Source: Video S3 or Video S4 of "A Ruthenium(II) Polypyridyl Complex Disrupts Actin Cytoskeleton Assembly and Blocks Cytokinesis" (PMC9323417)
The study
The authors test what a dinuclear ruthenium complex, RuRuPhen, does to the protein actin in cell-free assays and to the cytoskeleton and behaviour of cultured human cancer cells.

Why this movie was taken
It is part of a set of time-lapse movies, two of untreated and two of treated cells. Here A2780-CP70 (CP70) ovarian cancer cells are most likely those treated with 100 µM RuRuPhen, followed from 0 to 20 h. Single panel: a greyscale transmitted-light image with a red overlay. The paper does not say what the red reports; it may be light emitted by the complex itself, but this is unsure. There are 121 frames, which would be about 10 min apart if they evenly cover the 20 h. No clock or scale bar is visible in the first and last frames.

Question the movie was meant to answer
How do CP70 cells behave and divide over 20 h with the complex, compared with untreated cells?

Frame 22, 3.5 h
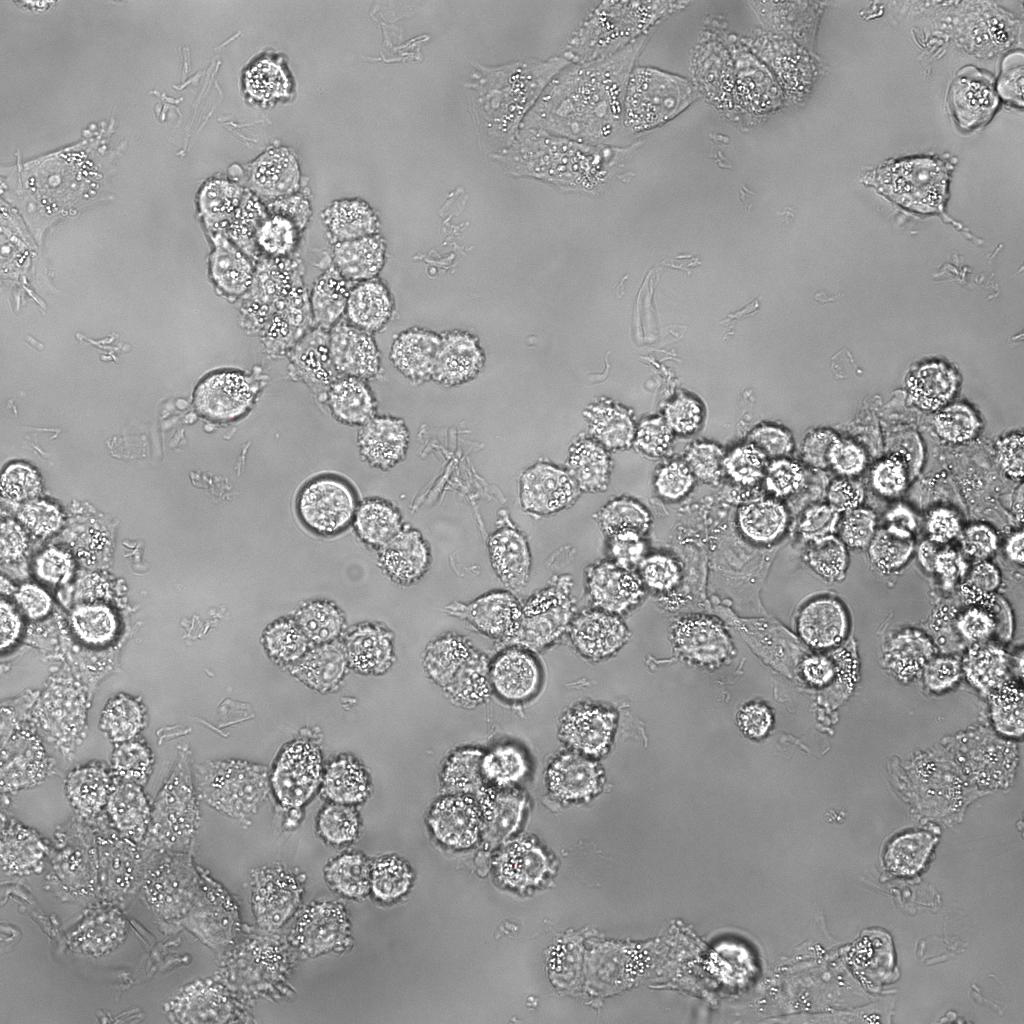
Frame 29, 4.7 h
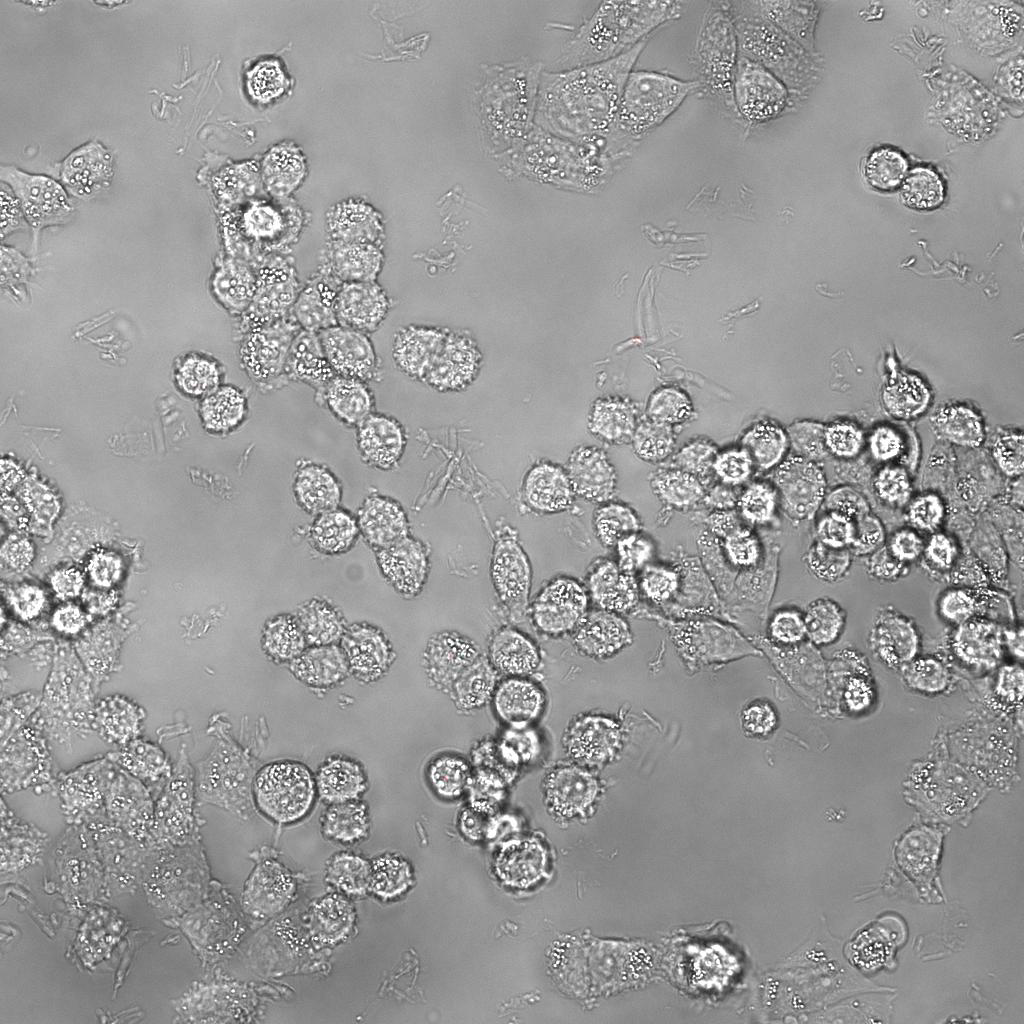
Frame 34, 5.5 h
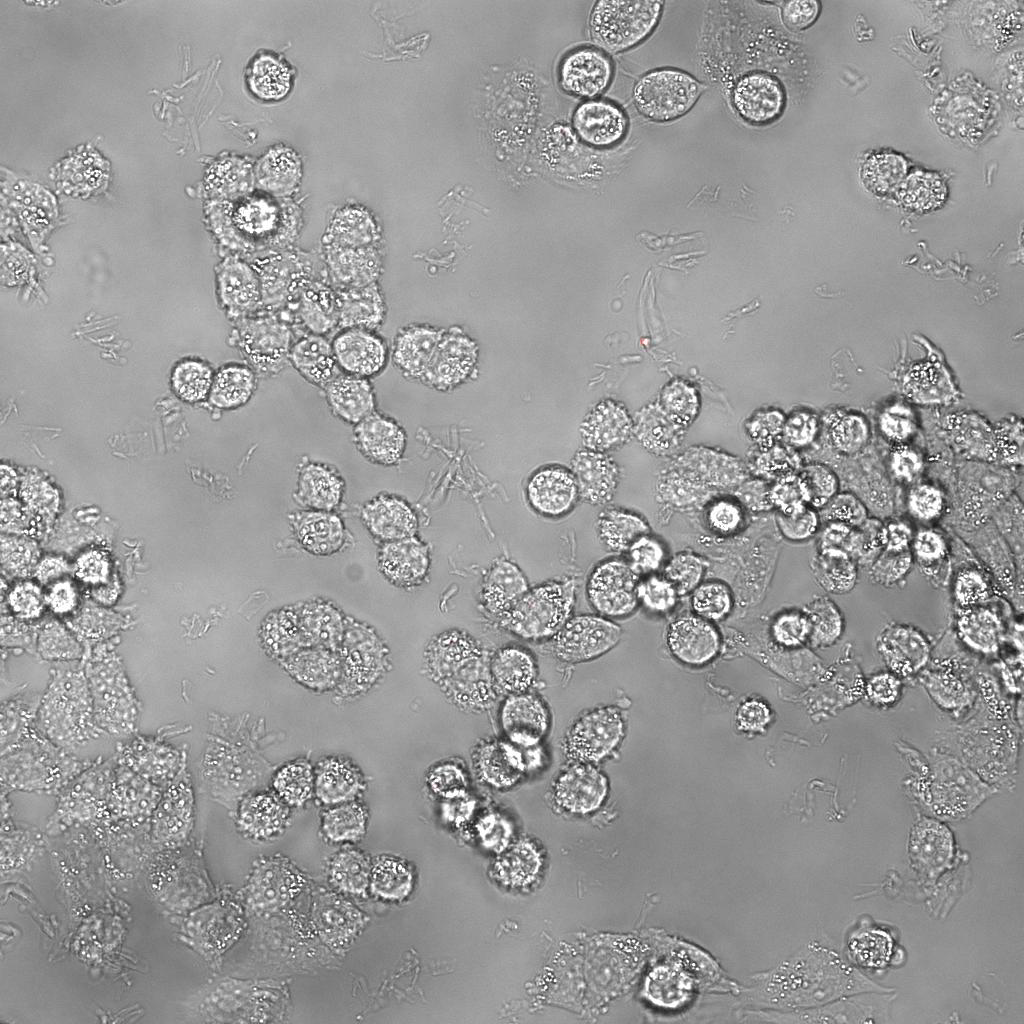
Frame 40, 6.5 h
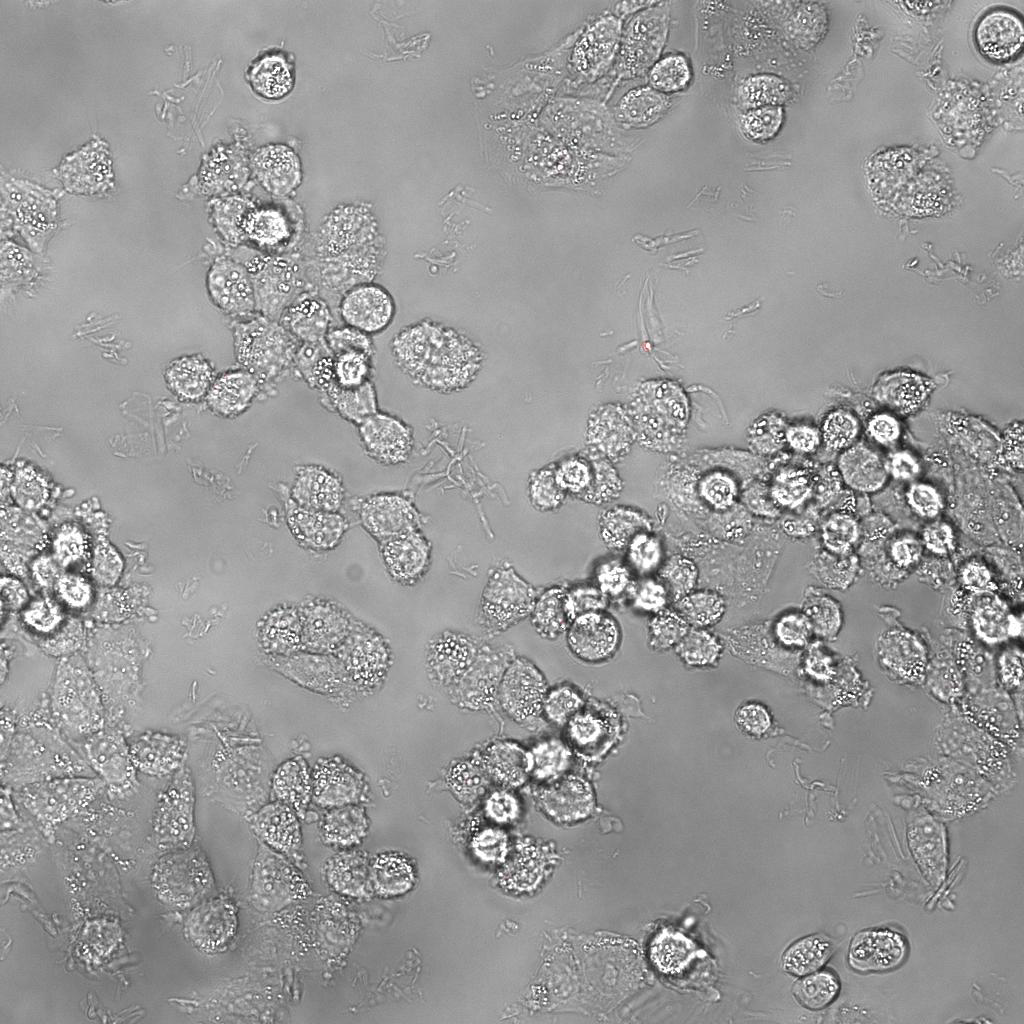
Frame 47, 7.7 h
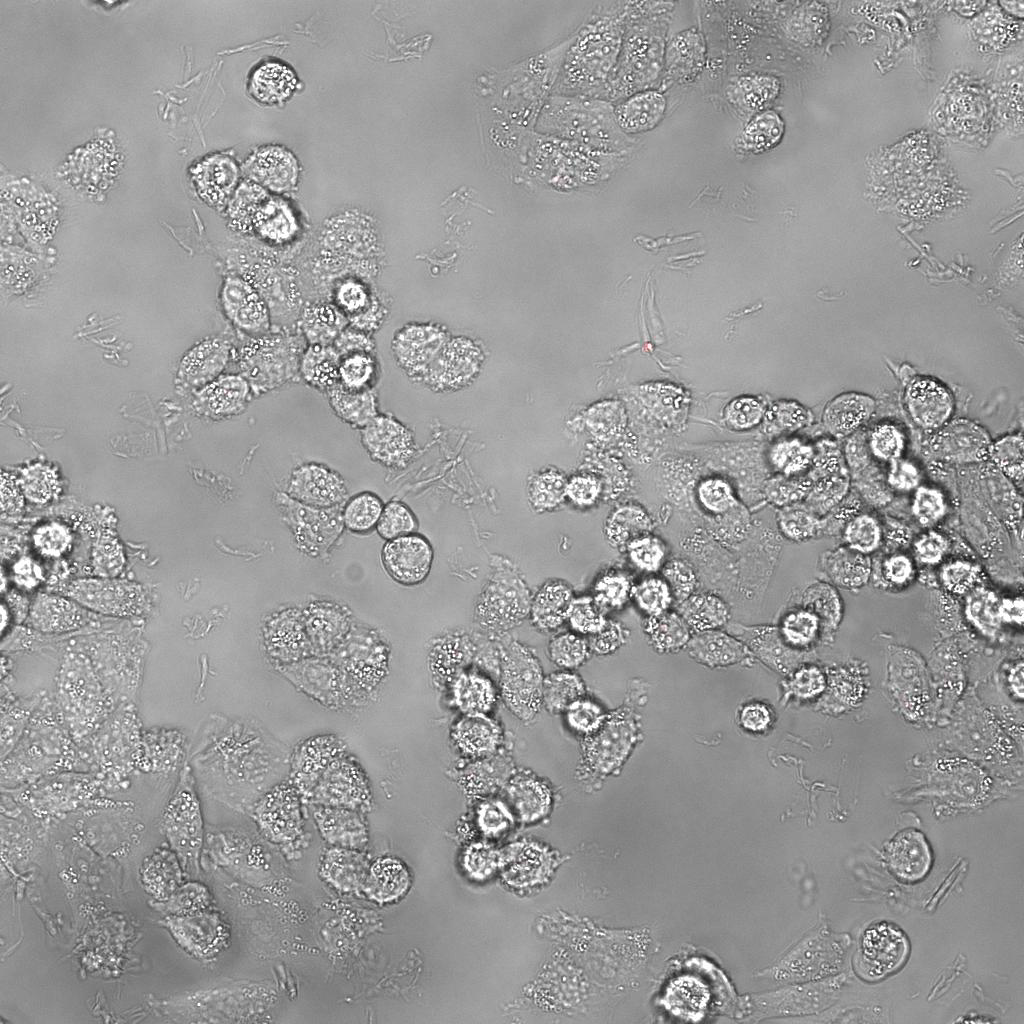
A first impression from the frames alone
Sister cells become unequal in adhesion: one perched and refractile, one flat. A large sphere at 3.3-3.5 h gives a bright perched cell touching a flatter one by 4.5 h. A pair with this arrangement can be followed in the close-ups to roughly 8.5 h. Notes 10 and 15 describe the same outcome at 9.5 h and 14.3-14.5 h. In other adherent cells, retraction fibres and cortical actin keep the spindle parallel to the substrate. Tilted divisions would place one daughter on top, and could explain both the stacked clumps and the small gain in covered area. The tilt is inferred, because depth is not measured.

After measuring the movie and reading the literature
Unequal sister cells also appear without the drug
After some divisions one daughter cell stays round and perched for hours while its sister flattens, but about 5 of 28 divisions scored in an untreated movie did the same, so the pattern does not need the drug, and whether the drug tilts divisions was not tested.

What could not be tested comes first: there is no depth, spindle or adhesion signal, scoring was not blind, and crowding was not matched. The cause of the unequal sisters is therefore inferred.

The sighting is real at all three places cited. In the movie assigned to RuRuPhen treatment a mitotic sphere divides at about 3.8 h. From 4.0 h one product is bright and dark-ringed and the other flatter. Brightness stays at 0.47-0.63 for the first and 0.15-0.31 for the second to 8.3 h, and the pair is still unequal at 10.5 h. An older perched cell blurs the moment of division, but the pair then moves together, joined by a bridge-like dot. The lower-right and lower-left examples are also there. The bad frames 1 and 2 do not matter.

The drug reading fails at the control. Clear unequal pairs were about 5 of 28 scorable divisions in untreated s002, 6 of about 19 in s005 and 2 of about 9 in s003, and 3 of about 22 in the main movie. The drug is not required. A moderate excess is not ruled out: about six more main-movie rows were possible cases, and an automatic count of perched cells was higher in main (0-11 per frame) than in s002 (0-5), though close to s005 (0-9). Which of s003 and s005 is untreated is inferred from rods and emission; s002 is untreated by every sign.

Tilt is not required in the two divisions followed from an edge-on plate. In s005 the sisters lie side by side and equally refractile (0.51, 0.53); within an hour one has flattened (0.20) while the other stays round (0.48) until about 4 h after division. An s002 division behaves alike, though crowded. Against this, three pairs, one of them untreated, were already unequal when first resolved, so tilt may contribute to some.

The simplest account is uneven re-spreading: one daughter reaches free substrate, the other stays on its sister or neighbours. The source text and Fig 5 do not mention unequal sisters (supplement passages); Fig 4 and Fig S6 were not opened. The paper's slowed spreading and delayed abscission could lengthen perching, but only one treated pair supports that. The nearest paper opened already shows unequal attachment of sisters with modest tilt in undrugged HeLa. I score this low: confirmed but ordinary.

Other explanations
1. Drug-caused spindle tilt through actin loss, as the general cause (about 7%). For: named pair already unequal at frame 25 with centres 29 px apart, against 34-36 px at frames 28-31 (32 and 31 px at 37 and 51, so the difference is small); lower-left pair already unequal at frame 87. Against: occurs in untreated cells and after 2 of 2 in-plane plates followed.
2. Tilt or unequal anchoring in some divisions, drug or no drug (about 40% that it contributes; overlaps with the best explanation). For: untreated s002 row 9 is unequal at first sight; PMC4949487 reports unequal attachment and tilt without drug. Against: mean tilts there are 5.5-9.7 degrees.
3. The drug raises the frequency or prolongs perching (about 25%). For: named pair at least 6.5 h, against about 2.5-3 h (s002 row 9) and about 4 h (s005 row 18); higher automatic count than s002; possible rows up to 9 of 22. Against: clear-case fractions are not higher, s005 counts are similar, crowding differs.
4. The perched cell of the named pair is an unrelated neighbour (about 10%). Against: joint movement and bridge-like dot.
5. It is dying (about 5%). Against: no fragmentation through frame 64. A fragmenting cell in the lower-left group at frames 84-88 shows that not every bright cell is a daughter.

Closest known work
PMC4949487 (opened, passages) is nearest: dividing HeLa on high fibronectin attach unequally, one anaphase daughter is shorter with larger focal adhesions, and the spindle tilts 9.7 degrees on average (5.5 on low fibronectin). Same: sisters unequal in adhesion without drug. Differs: minutes around anaphase, adhesion imaged, modest tilt, and stronger adhesion gives more tilt. Left as new: only the hours-long perching of one sister in CP70, seen here without adhesion data.
PMC6320846 (opened, passages): VEGF receptor inhibitors put the spindle poles in different focal planes in HeLa S3. Same: tilt under a small molecule. Differs: spindles stained; no perched sister in the passages read.
PMC10104879 (not opened, abstract opening): mitotic cells weaken matrix adhesion and strengthen adhesion to neighbours.
PMC10947085 (not opened): German-edition twin of the source paper.

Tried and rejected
Ring-template detection found the named sphere (a check gave no output), but tracks include non-dividing round cells, so rows were judged by eye.
Automatic perched counts at 12 frames (main 0-11, s002 0-5, s005 0-9, s003 0-1): main exceeds s002, which goes against 'no excess'. I give it little weight because s003 visibly has perched cells the detector misses, thresholds do not carry over between movies, and cell numbers are not normalised.
Exact frequency statistics rejected: scoring not blind, scorable rows approximate.
Fig 5a matching failed. A last search on A2780 daughters was refused because the budget was spent.

